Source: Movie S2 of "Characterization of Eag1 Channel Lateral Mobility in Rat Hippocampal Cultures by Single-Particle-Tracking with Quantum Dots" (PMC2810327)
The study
The authors label endogenous Eag1 (Kv10.1), a voltage-gated potassium channel, on living cultured rat hippocampal neurons and use single-particle tracking to ask how the channels behave at the cell surface, inside and outside synapses.

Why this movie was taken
It repeats the basic recording with a genetically encoded presynaptic marker instead of the dye FM4-64, to check behaviour in axons. Neurons from E18 rats were infected at 4 days in vitro with a virus expressing Munc13-eGFP (green, presynaptic boutons). Surface Eag1 was labelled with an antibody to an extracellular epitope plus Fab fragments carrying quantum dots (red spots). Single quantum dots blink, so a spot can vanish and reappear. The grey background is the transmitted-light image (called DIC in the caption, brightfield in the text). One overlay panel, no drug treatment mentioned, room temperature. Recordings in the study were generally made at 10 Hz for 90 s (900 frames); the timing of this file is not stated separately, and only about half its frames are distinct. No scale bar or clock is visible.

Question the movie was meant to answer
Do surface Eag1 channels change position over time, and does their behaviour differ inside and outside the presynaptic boutons?

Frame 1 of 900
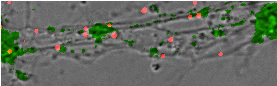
Axons of cultured hippocampal neurons run together as a loose bundle, carrying presynaptic boutons where synaptic vesicles are stored and released. Munc13 primes those vesicles for fusion at the active zone, so Munc13-eGFP marks presumed release sites. Eag1 is a tetrameric potassium channel that opens on depolarisation and does not inactivate. In other work, presynaptic Eag1 limits calcium entry during repeated firing, so how long channels stay in a bouton could matter for release. A channel in the plasma membrane can diffuse laterally unless scaffolds, the cytoskeleton or crowding hold it. Tracking single channels will test whether boutons restrain them.

At the start, Munc13-eGFP forms strings of small puncta along the neurites plus several much larger patches, which may be bouton clusters or strongly expressing swellings or cell bodies. Roughly fifteen quantum dots report a sparse, labelled subset of surface Eag1. A few overlap Munc13 patches, several sit beside them, and others lie on neurite membrane without the marker, so surface Eag1 is apparently not restricted to boutons. One or two spots lie away from any clear neurite and could be dots stuck to the substrate. A single frame cannot show which channels are mobile.

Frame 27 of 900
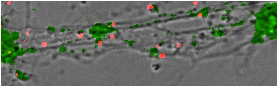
Within this short stretch, about 2.6 s if recorded at 10 Hz, some surface Eag1 channels move through the axonal membrane while others barely shift, so the population is already mixed. The clearest mover sits at the edge of a Munc13 punctum until about frame 10, detaches by frame 14, goes undetected at frame 18, then reappears farther along the neurite; this is probably one channel whose dot blinked. Its pause then departure suggests loose, reversible retention, although bouton membrane may simply slow diffusion.

Beside the large central Munc13 patch, one channel hardly moves, and another, detected there from frame 5, stays put, as expected if scaffolds or crowding confine them. Confinement is not special to boutons, though: two spots at the field's edge, away from marked boutons, are just as fixed. The Munc13 and transmitted-light images never change and are probably single stills, so they cannot show whether the axons drift; the fixed spots argue against it.

The spot I suspected might be stuck to the substrate moves up to an isolated punctum by frame 13 and is still there at frame 27, making adhesion to glass unlikely.

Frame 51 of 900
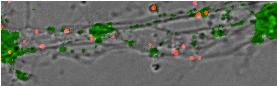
Eag1 channels keep diffusing along open axonal membrane while others linger at Munc13 sites, which fits passive movement with local, reversible retention. On the left neurite, a channel, probably the one that had left a Munc13 punctum, advances back toward that punctum by frame 37, then retreats by frame 51. That reversal argues against steady motor transport.

The bright channel beside the lower bouton runs along its neurite to a group of very small Munc13 puncta between frames 29 and 33, about 0.4 s at 10 Hz, then barely moves through frame 51. Its dot is dim in mid-run, but the successive positions make one channel likely, so a fast run ended in an abrupt hold.

In the upper-right bouton, an elongated signal resolves into two spots from frame 41, probably two channels sharing one bouton, one of which shifts within it. So residence there need not mean immobility. Two long-lived spots at the central patch are missing at frame 51; blinking could explain this as well as departure.

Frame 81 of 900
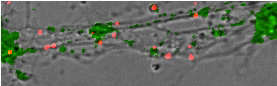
Retention of surface Eag1 looks temporary and local rather than a fixed property of a channel. The bright channel beside the tiny Munc13 puncta stays within a small area through frame 71, then slips off by frame 76 and moves back toward the lower bouton by frame 81. A hold lasting seconds (at 10 Hz), then a reversal, fits a weak binding site or a barrier in the membrane better than permanent anchoring.

Around the central Munc13 patch, one channel follows the upper edge from frame 56 and passes beyond it by frame 81, while others at the lower and right edges barely shift. Neighbours therefore behave differently, probably because only some are bound or fenced in.

On the lower neurite, another channel hardly moves from frame 56 onward although no Munc13 lies beneath it, so confinement also occurs outside marked boutons. One upper-right bouton channel is undetected from frame 66; blinking or departure could explain that.

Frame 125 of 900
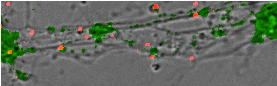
Eag1 channels keep wandering in and out of bouton edges, which fits passive diffusion with brief holds. The bright channel that slipped away earlier lingers beside the lower bouton through frame 101, overlaps its lower margin by frame 105, then slides along that margin to the opposite side by frame 113 and stays through frame 125. That return suggests a bouton can exchange channels with the membrane around it. Another channel hovers along the bouton's upper margin until frame 110; similar spots lie farther out afterwards, but blinking makes it uncertain whether they are the same one.

On the left neurite, two signals merge and separate repeatedly: one recurs at a fixed point just outside Munc13, while the other shuttles past and reaches a Munc13 punctum by frame 125.

At the central patch, the channel that had passed beyond the upper edge is back against it at frame 96, a reversal against steady transport. The lower-neurite channel without Munc13 still barely moves, probably tethered or fenced in, so Munc13 sites alone do not predict confinement.

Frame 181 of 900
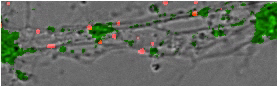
Bouton edges keep both releasing and holding surface Eag1 channels, so retention looks reversible. The bright channel that had returned to the lower bouton leaves its margin between frames 137 and 145, hovers farther along the neurite and drifts little through frame 181. Stretched signals in this stretch come from two channels lying close together near the neurite's branch. The channel at the isolated upper punctum slips off from frame 144 and is well clear by frame 162, so a hold of more than ten seconds was also temporary.

A second channel leaves the upper-right bouton after frame 121 and lies well along its neurite by frame 139, while its neighbour on the same bouton's Munc13 barely shifts. Around the central Munc13 patch, one channel roams the upper border, sliding inward by frame 157 and back to the upper-left edge by frame 163, while signals at the lower and right edges blink but recur in nearly the same places. These sites probably offer binding or crowding that slows escape.

The immobile channel on the lower neurite is undetected from frame 172, which could be blinking or release from its tether.

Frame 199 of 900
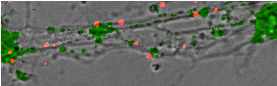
Surface Eag1 keeps exchanging between bouton margins and the surrounding axonal membrane, and being near a bouton is not enough to capture a channel. The bright channel shifts only slightly beside the lower bouton through frame 193, then by frame 196 reaches its lower margin and is still there at frame 199. This second return, after the approach around frame 118, suggests a revisitable, weakly retaining site, although diffusion along a narrow axon would also bring repeated encounters.

At the central Munc13 patch, the roaming channel slides from the upper-left border along the upper edge by frame 184, then edges partly back. It is therefore probably held near the patch without being rigidly anchored. The channel on the upper-right bouton's Munc13 still barely moves.

On the left neurite, the elongated signal resolves into two spots that approach and separate again, supporting two channels rather than one fast mover. Two further spots recur over the left-hand patch at the same places as in the first frames, so they are probably long-confined channels emerging from blinks rather than new arrivals.

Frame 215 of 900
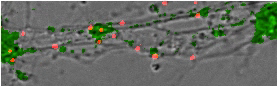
Boutons appear to slow surface Eag1 without freezing it. The bright channel stays beside the lower bouton through frame 210, then crosses to the other side of its lower margin by frame 212 and overlaps the Munc13 edge at frame 215. A hold followed by a quick shift fits weak binding, or brief trapping along the bouton membrane.

At the central Munc13 patch, the channel on the upper-left border slides around to the left edge. Signals also appear over the patch interior and its lower lobe, but blinking hides whether those channels moved in or were already there. By contrast, both channels at the left-hand patch barely shift.

Outside boutons, a channel slips off the small Munc13 strand by frame 204 and then lingers nearby. Another spot appears at frame 204 on the Munc13-free lower neurite and hardly moves; it may be the earlier confined channel emerging from a blink, which would weaken the idea that it escaped its tether.

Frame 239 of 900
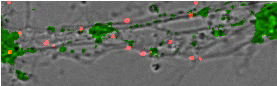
Bouton holds are giving way, so Munc13 sites look like places where Eag1 pauses rather than where it is fixed. The bright channel leaves the lower bouton's margin by frame 223, moves along the neurite through frame 227, turns back toward the bouton by frame 235, then retreats again. Such back-and-forth fits diffusion better than directed transport. The upper-right channel slides outward along its bouton's narrow Munc13 extension and lies at the far end by frame 239, so its long hold was not anchorage at one point, although it has not left marked membrane.

On the left neurite, a channel reaches a Munc13 punctum at frame 227 and is leaving by frame 235, under a second at 10 Hz, so entry does not guarantee capture. A channel at the central patch apparently escapes along the neurite from frame 231, although overlapping spots at frame 223 obscure which one.

Meanwhile, the Munc13-free lower-neurite channel still hardly moves, probably held by a tether or membrane fence independent of release sites.

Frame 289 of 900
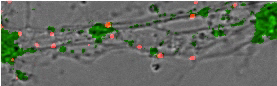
Surface Eag1 channels keep switching between travelling along open axonal membrane and pausing at Munc13 sites. The channel that left the central patch runs down the left side of the neurite, brushing small Munc13 puncta through frame 264, then by frame 272 stops beside a larger punctum and stays through frame 289. A run in one direction over about 3 s (at 10 Hz) can arise by chance in a narrow axon, and the stall argues against sustained transport, although brief directed motion is not excluded.

At the central patch, a channel detected on the upper edge at frame 256 shifts to its upper-right corner and then hovers there, while another at its lower-right margin barely moves. Local binding or crowding probably holds both.

The bright channel regains the lower bouton's near margin at frame 272, passes beneath it by frame 283 and sits on the far side by frame 289. One undetected frame interrupts the path, but the positions on either side join up, so this is probably one channel sliding along the margin. The Munc13-free lower-neurite channel remains confined.

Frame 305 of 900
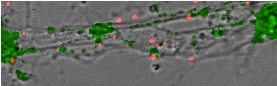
A surface Eag1 channel leaves the central patch while neighbours stay put, so holds again look finite and local. The channel on the patch's upper edge shifts to the corner by frame 297 and is off it by frame 299. Of the two spots beyond the patch at frame 305, this is the nearer one; the farther was already out on that neurite in the previous interval, so only one escape is seen.

The channel that stopped beside the left-hand Munc13 punctum remains there through frame 303 and is undetected at frame 305, probably a blink. A different channel, near the small Munc13 strand, moves toward the lower bouton, stretches at frame 300 and sits above it by frame 305. Meanwhile, the channel on that bouton's far side slides back under its lower margin by frame 305, as expected if it diffuses along bouton membrane while loosely retained.

The channel at the central patch's lower-right margin barely shifts. The Munc13-free lower-neurite channel is undetected at frames 292 and 297, yet recurs in almost the same place, so blinking explains its absence better than escape.

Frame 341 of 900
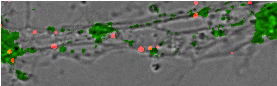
The lower bouton now releases one Eag1 channel as another comes up to it, so its membrane probably exchanges channels rather than holding a fixed set. The channel under its lower margin slides to the corner by frame 311, is clear by frame 317, then hovers just beside the bouton through frame 341 without re-entering. From above, a channel swings away at frame 311, but a signal reaches the upper margin by frame 323 and overlaps Munc13 there at frames 329 and 341. The stretched signals may hide a second channel, so which one arrived is uncertain.

On the left neurite, a channel advances from near the left-hand patch after frame 311, touches a Munc13 punctum at frame 339 and has already dropped back by frame 341, so contact did not capture it. The channel beside the punctum on the neurite above reappears in place by frame 323 and shifts only around it. The upper-right channel slides back along its bouton's Munc13 extension toward the bouton body.

At the central patch's lower-right margin, a channel blinks but recurs in place, still confined. The Munc13-free lower-neurite channel does likewise until frame 335, then is undetected at frame 341.

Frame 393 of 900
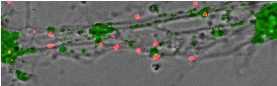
Eag1 channels pass along, into and around Munc13 sites in this interval, so a bouton is neither a closed barrier nor an obligatory trap. The upper-right channel has reached its bouton's main Munc13 body by frame 350, then creeps deeper and stays through frame 393. Entry followed by slow movement suggests crowding or weak binding within bouton membrane, although axon and bouton overlap in projection.

Beside the lower bouton, one bright signal splits into two channels at frame 363. One continues past the small Munc13 strand at frame 376 toward the central patch; its one-way run leaves transport possible, but contact with Munc13 did not stop it. The other moves back along the lower neurite to the bouton's lower margin by frame 369 and remains there, so the two part in opposite directions. Which was the earlier bright channel cannot be told.

Two other channels hover locally: one around the upper-left punctum, the other on a thin process beyond the central patch with no Munc13 nearby. The central patch's lower-right channel recurs in place. On the Munc13-free lower neurite, a spot holds still at frames 384–393, probably the confined channel after a long blink.

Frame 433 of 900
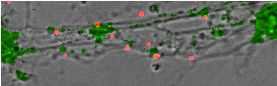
Eag1 channels reverse course and move onto Munc13-marked membrane here, as expected for diffusion with brief holds. The bright channel that had run from the lower bouton toward the central patch hovers until about frame 413, then turns back toward the small Munc13 strand, now close by at frame 433. That reversal weakens the transport reading I left open.

A channel detected above the central patch from frame 400, away from any clear neurite, closes in after frame 420 and overlaps the patch's upper edge by frame 433. It probably follows a thin, poorly resolved process, although a loosely attached dot is possible.

Retained channels still move locally. One shuttles along the lower bouton's lower margin, while the upper-right channel slips from within its Munc13 signal to the lower edge, where it stays, so its deeper entry was not permanent. By contrast, channels at the central patch's lower-right margin and on the Munc13-free lower neurite remain confined.

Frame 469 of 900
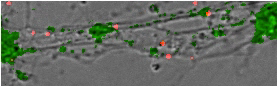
Eag1 channels are exchanged between bouton margins and axonal membrane, and a channel just outside the lower bouton shows that leaving one release site can be followed by reaching another. The channel shuttling on that bouton's lower margin slips off between frames 439 and 445, then hovers beyond it through frame 469. Above the bouton, a second channel lingers until frame 451, reaches a small neighbouring Munc13 punctum at frame 457 and, after an undetected frame, overlaps it at frame 469.

Other channels stay close to Munc13 while moving along it. The central patch's upper-edge channel slides to the patch's tip by frame 451 and is edging off at 469, while the upper-right channel moves from the lower edge back onto Munc13. Such mobility suggests weak, distributed retention rather than a single anchor.

On the upper-left neurite, a channel leaves its punctum between frames 435 and 443. A channel had stayed there, with blinks, for about 16 s (at 10 Hz), so even a long hold ends. One is back beside the punctum by frame 463, but two spots at frame 469 leave unclear whether it is the same one. The Munc13-free lower-neurite channel remains confined, though dimmer.

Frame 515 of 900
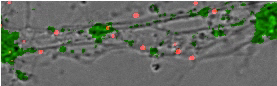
Holds at Munc13 sites keep ending and re-forming, which fits weak, repeated binding better than stable anchoring. The channel on the small punctum above the lower bouton has slipped off by frame 479, touches the punctum again at frames 489–497, and reaches the bouton's upper margin by frame 499. It stays until frame 509 and is undetected at 515. Channels can thus cross between neighbouring release sites in under a second at 10 Hz. The channel hovering beyond that bouton overlaps a tiny Munc13 punctum at frames 477–484, passes it by frame 492, and is back there at frame 515. The upper-right channel leaves its bouton by frame 481 and lingers against the next small Munc13 punctum along the neurite, another such crossing.

At the central patch, the channel I described as edging off instead moves back over Munc13 by frame 492, slides out to the tip by frame 507 and returns inward: it roams within a limited zone. Another channel advances from the small Munc13 strand toward the lower bouton.

The Munc13-free lower-neurite channel, undetected from frame 477, recurs in place by frame 507, still confined.

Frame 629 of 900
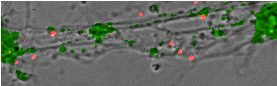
Surface Eag1 channels shuttle between boutons and open axonal membrane, and a bouton can regain a channel it has lost. The upper-right channel leaves the small neighbouring punctum, drifts back along its neurite from about frame 553, overlaps its former bouton's Munc13 by frame 571 and sits at its lower edge by frame 629. On the upper-left neurite, a channel leaves its punctum between frames 535 and 539, ranges past several smaller puncta to frame 587 and is back beside the same punctum by frame 623. If this is one channel, it diffuses widely yet stops again at a site that had held a channel before.

The channel advancing toward the lower bouton comes up to its edge at frame 521 but turns away by frame 534, then goes undetected after frame 572. At the central patch, a signal recurs at the lower lobe from frame 589 while the roaming upper-edge channel is still seen at frame 595, so these are two channels rather than one crossing the patch.

The Munc13-free lower-neurite channel still recurs in place despite absences, so its tether or fence outlasts most bouton-edge holds seen here.

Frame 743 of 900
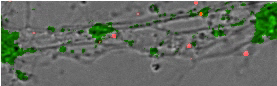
Eag1 channels held apart at different sites behave independently even when they meet: a mobile channel passes the confined one on the Munc13-free lower neurite. The two signals merge from about frame 660, the mover is on the far side by frame 671, and both are resolved by frame 681. The mover, probably the channel seen earlier at the tiny Munc13 punctum, pauses until about frame 703, then runs toward the right-hand patch through 743. The confined channel stays put, so whatever holds it does not block the neurite and probably acts on that channel alone; a dot stuck to the glass would look the same. The one-way run fits diffusion, but transport is not excluded.

A second channel touches the lower edge of a small Munc13 punctum at frames 667–686, then sits beside it at 705 and 743, consistent with weak capture. The channel beside the upper-left punctum, held again since before this interval, leaves after frame 727. The upper-right channel blinks but shifts only around its bouton. At the central patch, signals at the lower lobe and lower-right margin recur in place, as expected for two retained, blinking channels. The left-hand patch's channels are undetected at 743, through blinking or departure.

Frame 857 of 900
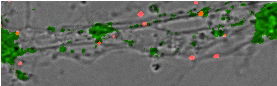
Surface Eag1 channels pass from one presynaptic site to another here, so neighbouring boutons probably share channels through the membrane between them. The channel beside the small Munc13 punctum leaves by frame 781, lingers until 800, then travels to a neighbouring bouton, touching its lower edge at frame 838. A spot at that bouton's far corner at 857 suggests it slid along the margin. At the left-hand patch, one channel moves in from the neurite and overlaps the upper edge by frame 857. A spot outside the lower edge at 857 may be a second channel, since a confined one recurs on that edge between blinks.

The isolated upper punctum takes up a channel that had hovered on the nearby Munc13-free process, holds it around frames 781–819, about 4 s at 10 Hz, and releases it back to the same stretch by frame 841. The channel that ran toward the right-hand patch stalls, then heads back from frame 800, which weakens the transport reading I left open.

The upper-right bouton channel now stays on Munc13, and the Munc13-free lower-neurite channel still recurs in place: confinement persists both inside and outside boutons.

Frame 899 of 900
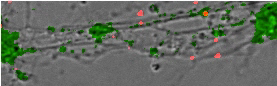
Surface Eag1 channels end the recording as they began, with some roaming, some held, and bouton contact slowing rather than fixing them. The channel that reached the neighbouring bouton slides from its far corner along the lower margin by frame 871, slips just clear at 878, touches again at 885-892 and is off once more at 899. Such hovering fits weak retention along bouton membrane. The upper-right channel also shifts, yet stays on Munc13.

At the left-hand patch, a lower-edge signal alternates between contact and open membrane, and frame 878 shows two spots, so more than one channel is involved. Near the small Munc13 strand, an intermittently detected channel reverses along its neurite, consistent with diffusion.

The Munc13-free lower-neurite channel dims at 892 but recurs in place, while its neighbour still wanders locally. So the movie answers yes to movement, whereas for boutons it suggests transient, leaky retention, with confinement outside them too. Blinking and few channels leave the size of any difference to measured trajectories.

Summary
Eag1 channels sit in the axonal membrane, where they can diffuse unless something holds them. Munc13-eGFP marks presumed release sites. Times assume 10 Hz.

By about 2.6 s (frame 27), mobile and nearly still channels coexist. Channels then pause at bouton margins, leave and sometimes return. One bright channel returns to the lower bouton around 11 and 20 s. A channel leaves the isolated upper punctum by 16 s. Another runs from the central patch to an upper-left punctum, where a channel stays from about 27 to 43 s. The upper-right channel slides along its bouton's Munc13 extension (24–34 s), crosses to a neighbouring punctum by 48 s and is back by 57 s, if its identity held through blinks. Late on (74–84 s), a channel passes from beside one punctum to a neighbouring bouton. Other signals recur in place, including one beside the central patch and, from about 4.5 s, one on Munc13-free lower neurite. Repeated reversals favour diffusion with reversible holds over sustained transport. The Munc13 image is a still, so it cannot exclude bouton drift; the fixed spots argue against drift.

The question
Surface Eag1 clearly changes position: frames 229–271, 703–743 and 781–838 show channels travelling along neurites. Whether behaviour differs inside and outside boutons is answered only partly. Leaving out fixed spots, the median step over 0.2 s is about 1.0 pixel on Munc13 and 1.4 pixels away from it. Much of this difference comes from one slow channel at the upper-right bouton; without it the values are about 1.3 and 1.4, and steps of one channel are not independent. The channel beside the upper-left punctum keeps jittering as fast as free ones, so it is corralled rather than slowed. Confinement also occurs without Munc13: one spot stays fixed from frame 45 to 899, and from about frame 310 a channel hovers for some 40 s on a thin Munc13-free process. So boutons appear to be leaky retention sites, not exclusive traps. Without a scale bar, and with few channels, blinking and overlap in projection, diffusion coefficients and dwell times need many more trajectories.

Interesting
First, a spot on Munc13-free neurite stays within about half a pixel for some 85 s, while a channel passes it (frames 660–671). This could mean a tether specific to that channel, a small membrane domain or an unmarked synapse. A dot stuck to the glass is also possible, because spots at the field's edge away from marked boutons are nearly as fixed. I am sure of the immobility, but not of its cause. Actin disruption, staining for endogenous Bassoon and a no-primary-antibody control would help.

Second, many holds occur at Munc13 margins, with channels sliding along them (frames 105–113, 433 and 857–871). Eag1 may favour perisynaptic membrane, where it could shape spikes near release sites. My confidence is low, because projection and the threshold of the Munc13 signal could create edges. Three-dimensional super-resolution with an active-zone marker would test it.

Third, channels leave one release site and reach another (frames 475–481, 489–499 and 773–838), once in under a second and once with a return, so neighbouring boutons may share a diffusing Eag1 pool. Confidence is moderate, given blinking. Photoconverting tagged Eag1 in one bouton, with and without stimulation, would test sharing and whether activity changes it.

